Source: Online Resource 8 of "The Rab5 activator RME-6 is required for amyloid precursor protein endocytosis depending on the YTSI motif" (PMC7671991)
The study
The authors compare normal APP with versions altered in the short intracellular tail (sorting motifs deleted, the whole tail deleted, or lysines replaced) and ask how each change affects the handling of APP from the cell surface.

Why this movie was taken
It is one of a set of live antibody uptake recordings. Mouse neuroblastoma N2a cells express APP 5R (label in frame), a myc-tagged human APP in which five tail lysines are replaced by arginines so that ubiquitin cannot be attached there. Living cells were kept cold and incubated for 30 min with an Alexa 488-conjugated anti-myc antibody, which binds the extracellular tag; unbound antibody was washed off. Green is this antibody. Medium at 37 °C was then added and filming began immediately. Widefield fluorescence, single plane (no z-stack), autofocus on; one image per minute over about 20 min, 20 frames. No clock is printed. Scale bar 10 µm.

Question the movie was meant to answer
Where is the antibody-labelled APP 5R in the cells after warming, and does its distribution change over the recording?

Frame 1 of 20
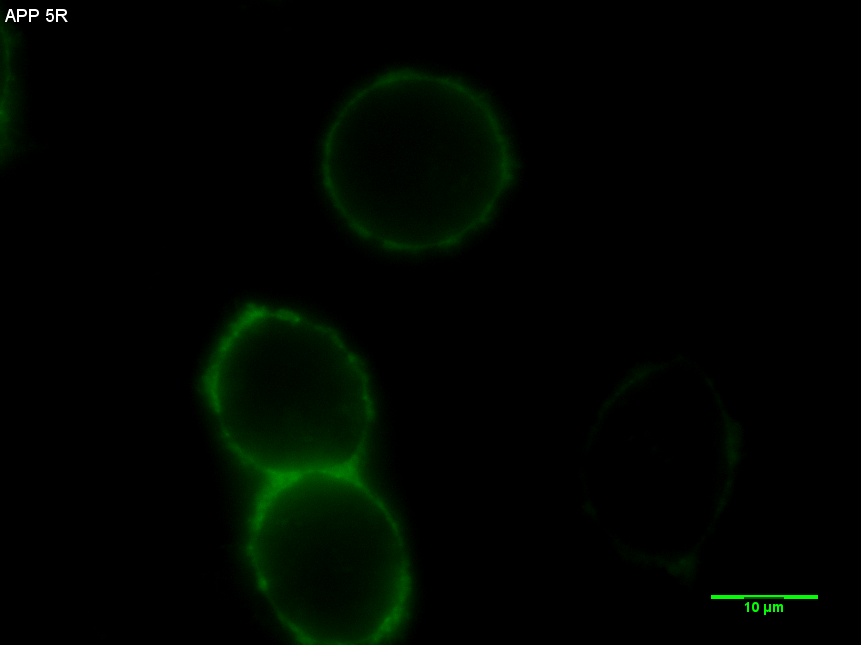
APP is a single-pass membrane protein with a large extracellular part, here carrying the myc tag, and a short cytosolic tail. In neurons and cell lines, adaptors that read the tail's YENPTY motif draw APP into clathrin-coated pits, and within minutes it reaches early endosomes, from which it can be recycled, processed or sent to lysosomes. Ubiquitin on tail lysines can act as a sorting signal, often for entry into the internal vesicles of late endosomes. APP 5R keeps the motif but lacks those attachment sites, so warming tests whether uptake can proceed without them. Because the antibody was bound in the cold, it follows only the APP that was at the surface then, not newly made protein.

At this first time point the labelled APP 5R is still at the plasma membrane: each cell has a thin, slightly uneven rim and no distinct spots inside, as expected when cold has stalled endocytosis. The faint interior haze is probably out-of-focus surface label in widefield. Signal is strongest where the two touching cells meet, probably because two membranes and their folds overlap there, rather than because APP is recruited to the contact. The much dimmer neighbour probably expresses less APP 5R at its surface.

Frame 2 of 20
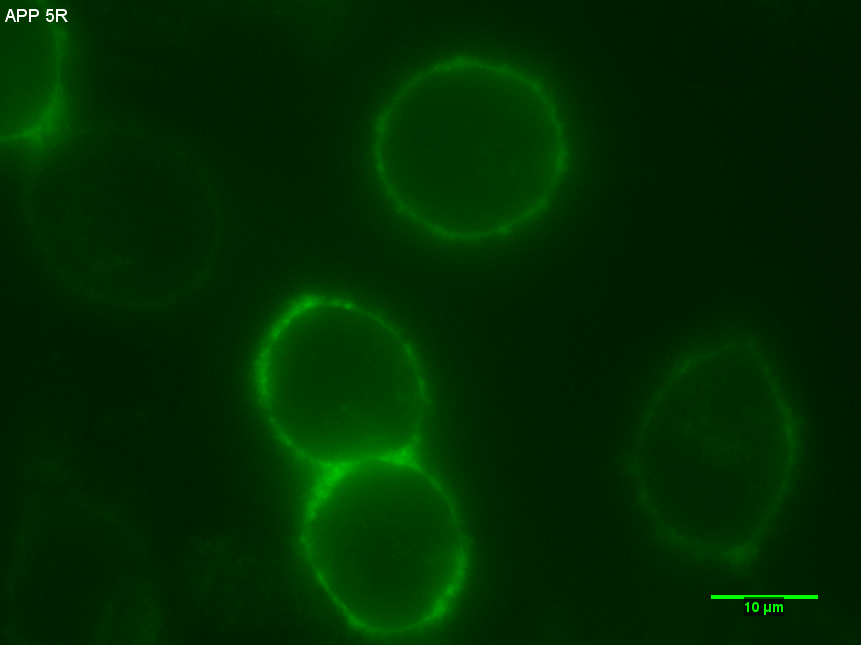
After about a minute of warming, almost all the labelled APP 5R is still at the plasma membrane. The rims remain continuous, and no clear spots have formed beneath them. The cell interiors look brighter, but so does the empty medium, so this is a change in exposure or display and not uptake. The same change reveals very dim neighbours, probably cells with little or no APP 5R, seen by autofluorescence or weak antibody binding.

The lag is not evidence of a sorting defect. In other cells a clathrin-coated pit takes roughly a minute to form and pinch off, and single vesicles carry too little antibody to stand out until they fuse into endosomes. The faint smudge inside the upper cell of the pair could be early cargo or out-of-focus surface label. The thick stretches of rim and the bright contact corners persist, which fits folded membrane better than APP actively clustering.

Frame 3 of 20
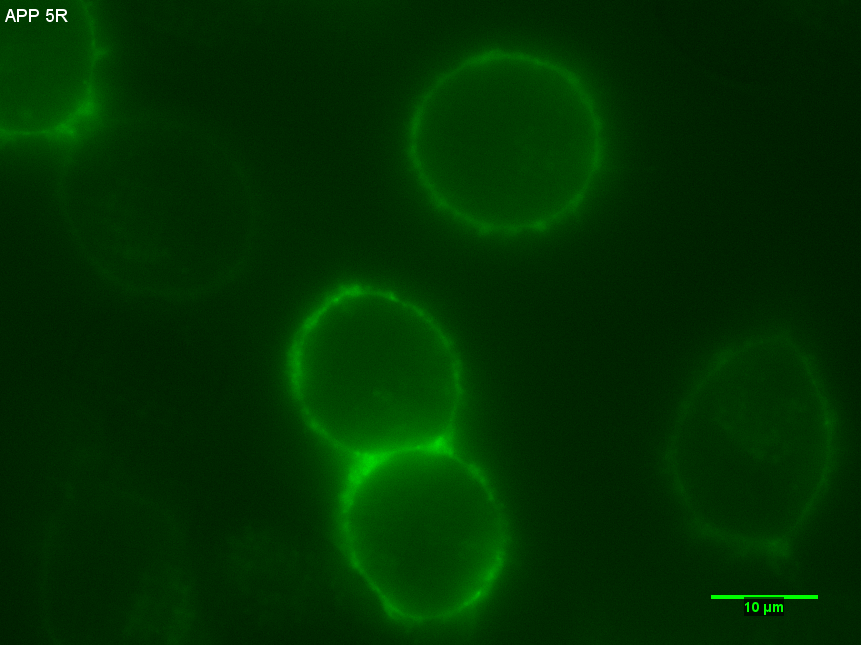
About two minutes into warming, the labelled APP 5R is still held at the plasma membrane: every bright cell keeps a continuous rim and none has gained distinct internal spots. All the cells have moved together by the same amount, so this is stage drift and not migration. Once that is allowed for, the thick rim stretches and the bright corners of the cell contact sit where they were, so label is not visibly flowing along the surface or gathering into caps.

The faint smudge in the upper cell of the pair has kept its place within the cell and has not brightened. That slightly favours surface folds out of focus or autofluorescence over a growing, moving endosome, though a stationary one is possible. Grainy haze also appears in neighbours with barely any rim, so similar dim texture cannot be counted as uptake. Pits may already be budding, but each would carry too little antibody to show or to thin the rim measurably.

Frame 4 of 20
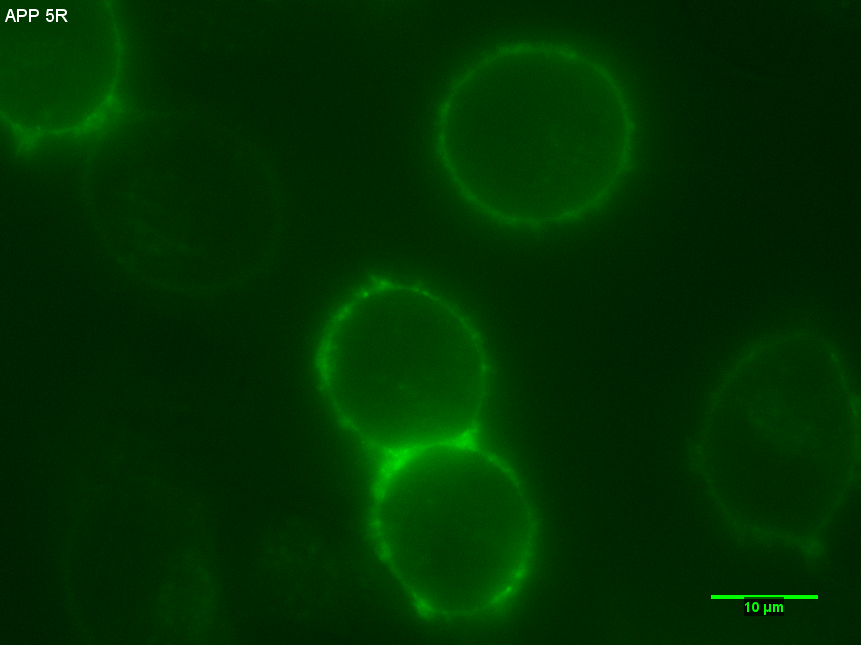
About three minutes into warming, the labelled APP 5R is still overwhelmingly at the plasma membrane, but the upper paired cell's rim has begun to change. It has lost about a quarter of its contrast since the first minute and looks more beaded, with short tufts projecting outward at the top. Tufts that point outward are more likely small ruffles or microvilli carrying surface APP than endocytic structures, while beads within the rim could be folds or label gathering into pits. The lower cell's rim and the contact have hardly dimmed, so whole-field bleaching does not easily explain the difference; a small change in focus across the pair could.

Inside, the upper cell's smudge persists in about the same place with a slightly sharper point, and the lower cell shows a barely visible speck. The isolated cell now has a few very faint grains gathered on one side of its interior. These could be the first endosomes holding antibody, but similar grain sits inside neighbours with barely any rim, so autofluorescent organelles are as likely. None counts as uptake unless it brightens, multiplies or moves.

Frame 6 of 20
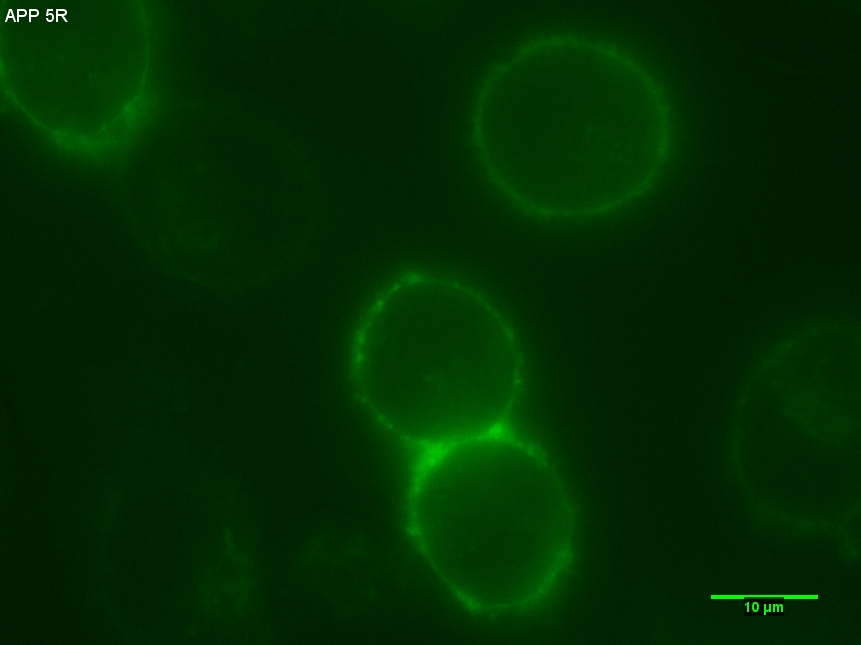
About five minutes into warming, the labelled APP 5R is still mostly at the plasma membrane, but on the free side of the upper paired cell the rim is breaking up into separate beads with dimmer stretches between them. The beads sit on the rim rather than inside it, so they are probably surface clusters or label gathered in pits or just-formed vesicles, which widefield cannot separate. The bivalent antibody could also cluster APP by cross-linking it. Membrane folds remain possible, since the outward tufts at the top have shrunk to a single bright knot.

The change is not uniform: the isolated cell keeps a smooth rim, and the lower paired cell's rim has become blurrier, perhaps from focus. Rims have dimmed in all three cells, most in the upper one. The lower cell's speck has not persisted, so it was not good evidence of an endosome, and the upper cell's smudge remains faint near its old place. The isolated cell's grains persist on the same side and stand out slightly more. They could be early uptake gathering beside the nucleus, but dim neighbours show grain that strengthens over the same minutes, so transfer of label inward is not yet convincing.

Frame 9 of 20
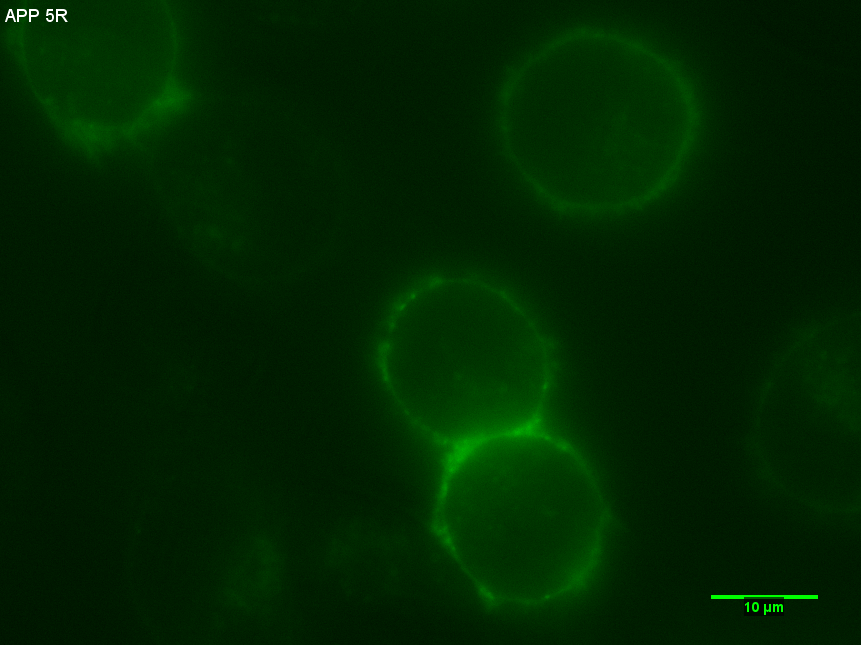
About eight minutes into warming, most of the labelled APP 5R that can be seen is still at the surface, and the membrane is changing shape. The lower paired cell now has small points on both flanks, and the cell at the field's edge has pushed out a knob at its lower corner. These are probably ruffles or short protrusions formed as actin activity recovers from the cold, carrying labelled APP outward. The beads along the upper paired cell's free side persist without moving inward, which fits folds or stable clusters better than single pits, though successive pits could look similar.

The first internal candidates have appeared. The lower paired cell holds several faint specks, one of them followed in nearly the same place for about a minute or two, and the isolated cell's one-sided patch of grain has grown brighter although its rim has lost over a third of its contrast. Both fit early endosomes, but a dim neighbour's grain brightened too, so autofluorescence or focus is not excluded. In the companion normal APP recording a granular cluster is more distinct by this time, and in cultured HEK cells most surface-labelled APP was internal by 10 minutes (PMC1208872). APP 5R therefore looks slower here, though one recording of each cannot show that the lysines are the cause.

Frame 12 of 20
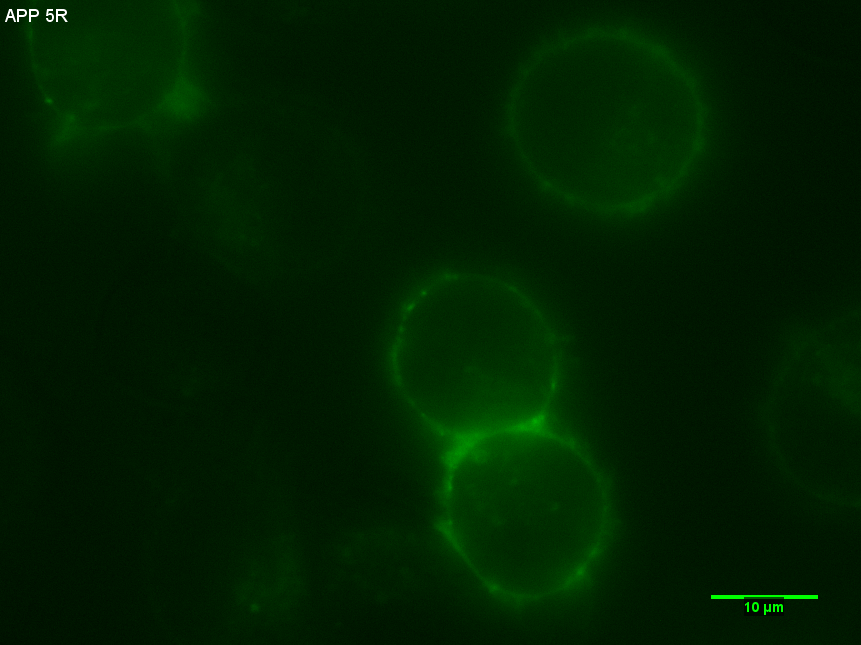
About eleven minutes into warming, the lower paired cell is probably taking in a modest amount of labelled APP 5R. It now has three clear specks well inside it: one has stayed near the same place for about four minutes, and the other two have sharpened recently. Persistent, brightening specks fit early endosomes that have gathered enough antibody to show. The companion recording of APP lacking both tail sorting motifs gains almost no such specks, which makes simple bleaching of the rim an unlikely way to reveal them. A grainy patch has also appeared just beneath the contact, but it could be contact membrane folding into focus.

Other cells differ. The isolated cell's patch of grain has nearly doubled in contrast since the first minute, as expected if endosomes collect beside the nucleus, but dim neighbours also contain grain and one holds a bright point. The upper paired cell's speck has not brightened, and beads still line its free side. The cell at the field's edge has reshaped its lower border into a thin rim between two fuzzy corner projections, with a bright bead on the rim, probably through actin remodelling. Most visible label remains on rims and at the contact.

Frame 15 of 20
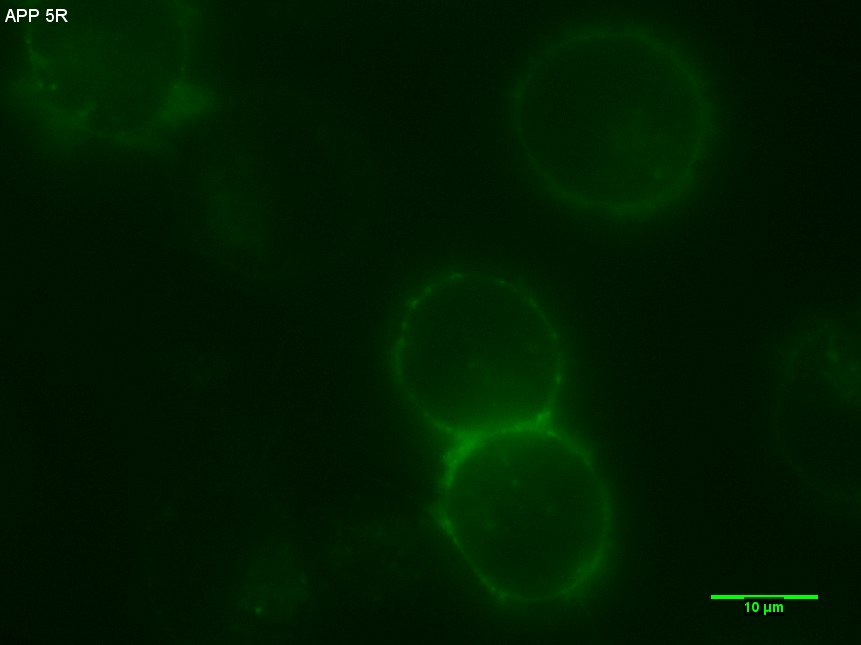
About fourteen minutes into warming, the cells still hold much of their labelled APP 5R at the plasma membrane, but probable uptake now shows in more than one cell. In the lower paired cell, the clearest speck has stayed in the same place for at least three minutes and brightened slightly, which fits a slow-moving endosome better than noise. The grainy patch beneath the contact vanished within a minute, so it was probably folded or briefly focused membrane.

In the cell at the field's edge, a bright bead lay on the rim two minutes ago; now one bright spot lies about 1 µm inside a second that is still at the membrane. This is the nearest thing yet to label passing inward, although a fuzzy fringe is spreading outward along that border and could fold membrane over it. A point has stood out just inside the isolated cell's rim for about two minutes, beside its larger one-sided patch of grain, which holds its brightness while the rim keeps fading. The upper paired cell differs: its beads line both flanks without moving inward, and its central speck does not grow. Rim loss exceeds the visible internal gain, so bleaching, focus or ectodomain shedding probably contribute alongside endocytosis.

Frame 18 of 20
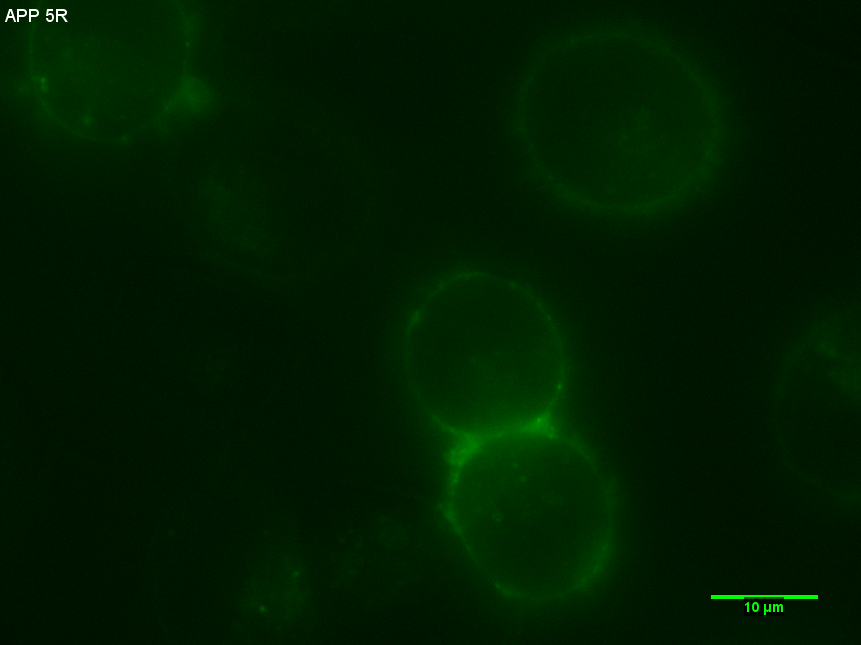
About seventeen minutes into warming, the lower paired cell probably holds a small set of labelled APP 5R endosomes. The two specks nearest the contact have closed from nearly 3 µm to about 1.4 µm apart in two minutes, as moving compartments would. Deeper in the cytoplasm a faint point has become a spot with a ring-like outline about 1 µm across, visible for about two minutes. It could be an enlarged endosome with APP 5R on its limiting membrane: in N2a and other cells, losing ESCRT proteins leaves APP in such rings (PMC4510853). A macropinosome is also possible, since antibody-labelled APP enters vesicles about 1 µm across in neuronal cells (PMC4501290), and a slightly defocused spot can look the same.

Uptake looks uneven. The upper paired cell's central speck has not grown, and its free-side beads have faded or merged into one elongated knot on the rim. The isolated cell's point is no longer distinct, but its patch of grain remains, more obvious as the surrounding rim fades. The edge cell's fringe has mostly withdrawn, leaving a crisp rim with bright spots up to about 1 µm inside it, which strengthens the case that they are internal. The contact remains the brightest site, so much of the label is still at the surface.

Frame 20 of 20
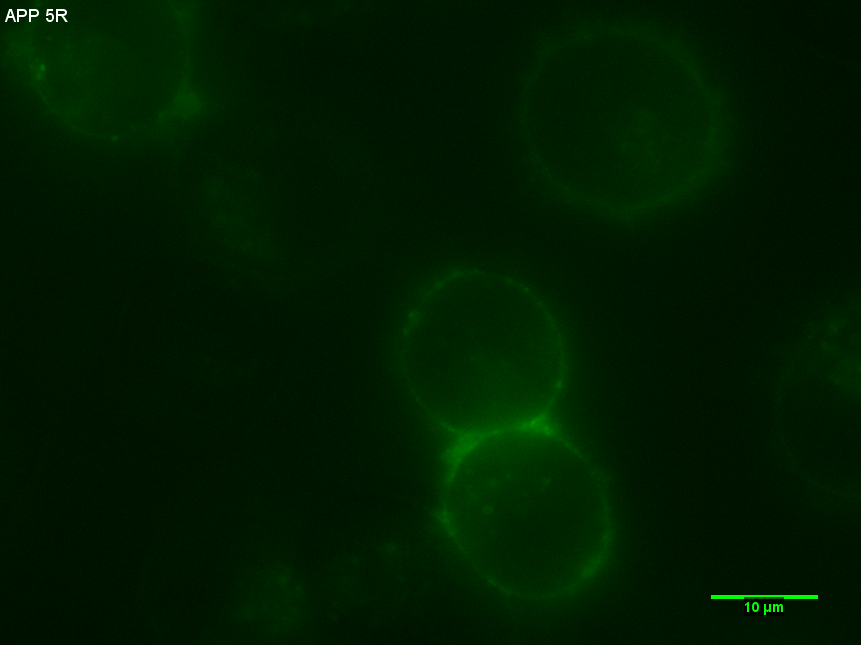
About nineteen minutes into warming, the lower paired cell still probably holds internalised APP 5R in several spots. The ring-like spot has persisted for two more minutes while shifting about 1 µm toward the contact, which supports a real, slow-moving compartment. The two specks near the contact are no longer a distinct pair; grains lie near one flank, with a short streak toward the other. Endosomes may have moved or fused, but points in the dim neighbour have blurred over the same interval, so a small focus shift could hide some and reveal others. The edge cell keeps two bright spots just inside its rim, and the isolated cell keeps its one-sided patch of grain.

The upper cell's central speck has faded without growing, so it was probably not accumulating cargo, and its rim knot has not moved inward. The recording ends with APP 5R still clearest at rims and contact, and with modest, uneven probable uptake. In the companion normal APP recording, both fully visible cells have distinct granular clusters beside the nucleus by now, whereas cells with both tail sorting motifs deleted have gained almost none. Removing the lysines therefore probably does not abolish uptake; whether it slows it needs more cells filmed identically.

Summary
APP is a membrane protein whose cytosolic tail carries the YENPTY motif, through which, in other work, adaptors help draw it into clathrin-coated pits and endosomes. APP 5R keeps that motif but lacks five lysines where ubiquitin could attach. The antibody follows only APP 5R that was at the surface in the cold.

At 0 min the label forms thin rims, brightest where two cells touch, with no distinct internal spots. By about 3 min the upper paired cell's rim has dimmed and begun to bead, and from about 5 min the beads are separate. By 8 min other cells show small protrusions, probably recovering actin activity, and the lower paired cell has its first faint specks. These sharpen by 11 min, and a ring-like spot shows from about 16 to 19 min. The isolated cell's one-sided patch of grain nearly doubles in contrast by 11 min and then persists. The edge cell has a bead on its rim at about 10–12 min and bright spots just inside it by 14–19 min. Rims lose roughly 55–75% of their contrast, more than the visible internal gain accounts for. In the recording with both sorting motifs deleted rims lose only about a fifth, so uptake may contribute, as may bleaching, focus, antibody loss or ectodomain shedding.

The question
The movie answers largely. After warming, labelled APP 5R remains clearest at the plasma membrane and cell contact for about 19 min (frames 1, 3, 9, 15 and 20). Its distribution does change: the surface becomes beaded in one cell (frames 6–15), a few probable endosomes appear in the lower paired cell (frames 9–20), grain strengthens in the isolated cell (frames 4–12), and spots come to lie inside the edge cell's rim (frames 15–20). Uptake therefore looks modest and uneven. A single widefield plane could miss dim or out-of-plane endosomes, and grain in barely labelled neighbours weakens the isolated cell's evidence. In the companion recordings, normal APP builds distinct clusters beside the nucleus, while APP lacking both sorting motifs gains almost no internal spots. APP 5R falls between, so the lysines are probably not essential for uptake. With one recording of each, and illumination and display not known to match, a true slowing cannot be established.

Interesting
First, the upper paired cell's rim resolves into beads that persist for minutes without visibly moving inward, whereas a bead on the edge cell's rim is followed by spots about 1 µm inside it. The beads could be stalled pits, antibody-induced clusters or membrane folds. I am confident of the beading, but not its cause or the inward passage. TIRF with labelled clathrin and a membrane dye, comparing intact antibody with monovalent Fab, would separate these.

Second, the lower paired cell gains a ring-like spot about 1 µm across. It could be an enlarged endosome keeping APP 5R on its limiting membrane, resembling the rings seen when ESCRT proteins are depleted (PMC4510853), or a macropinosome, a route that antibody binding to APP enhances (PMC4501290). My confidence is low, because defocus can mimic a ring. Confocal stacks with Rab5, Rab7, LAMP1 and fluid-phase dextran, beside normal APP, would test it.

Third, the contact keeps nearly 60% of its signal from about 2 min to the end, while the pair's rims keep about 35–50%. Contact membrane may retain APP, perhaps through adhesion between APP ectodomains on adjoining cells (PMC4253958), though overlapping membranes suffice to explain its brightness. Confidence is low. FRAP and ratio imaging against a membrane dye, including pairs where one cell lacks APP, would help.

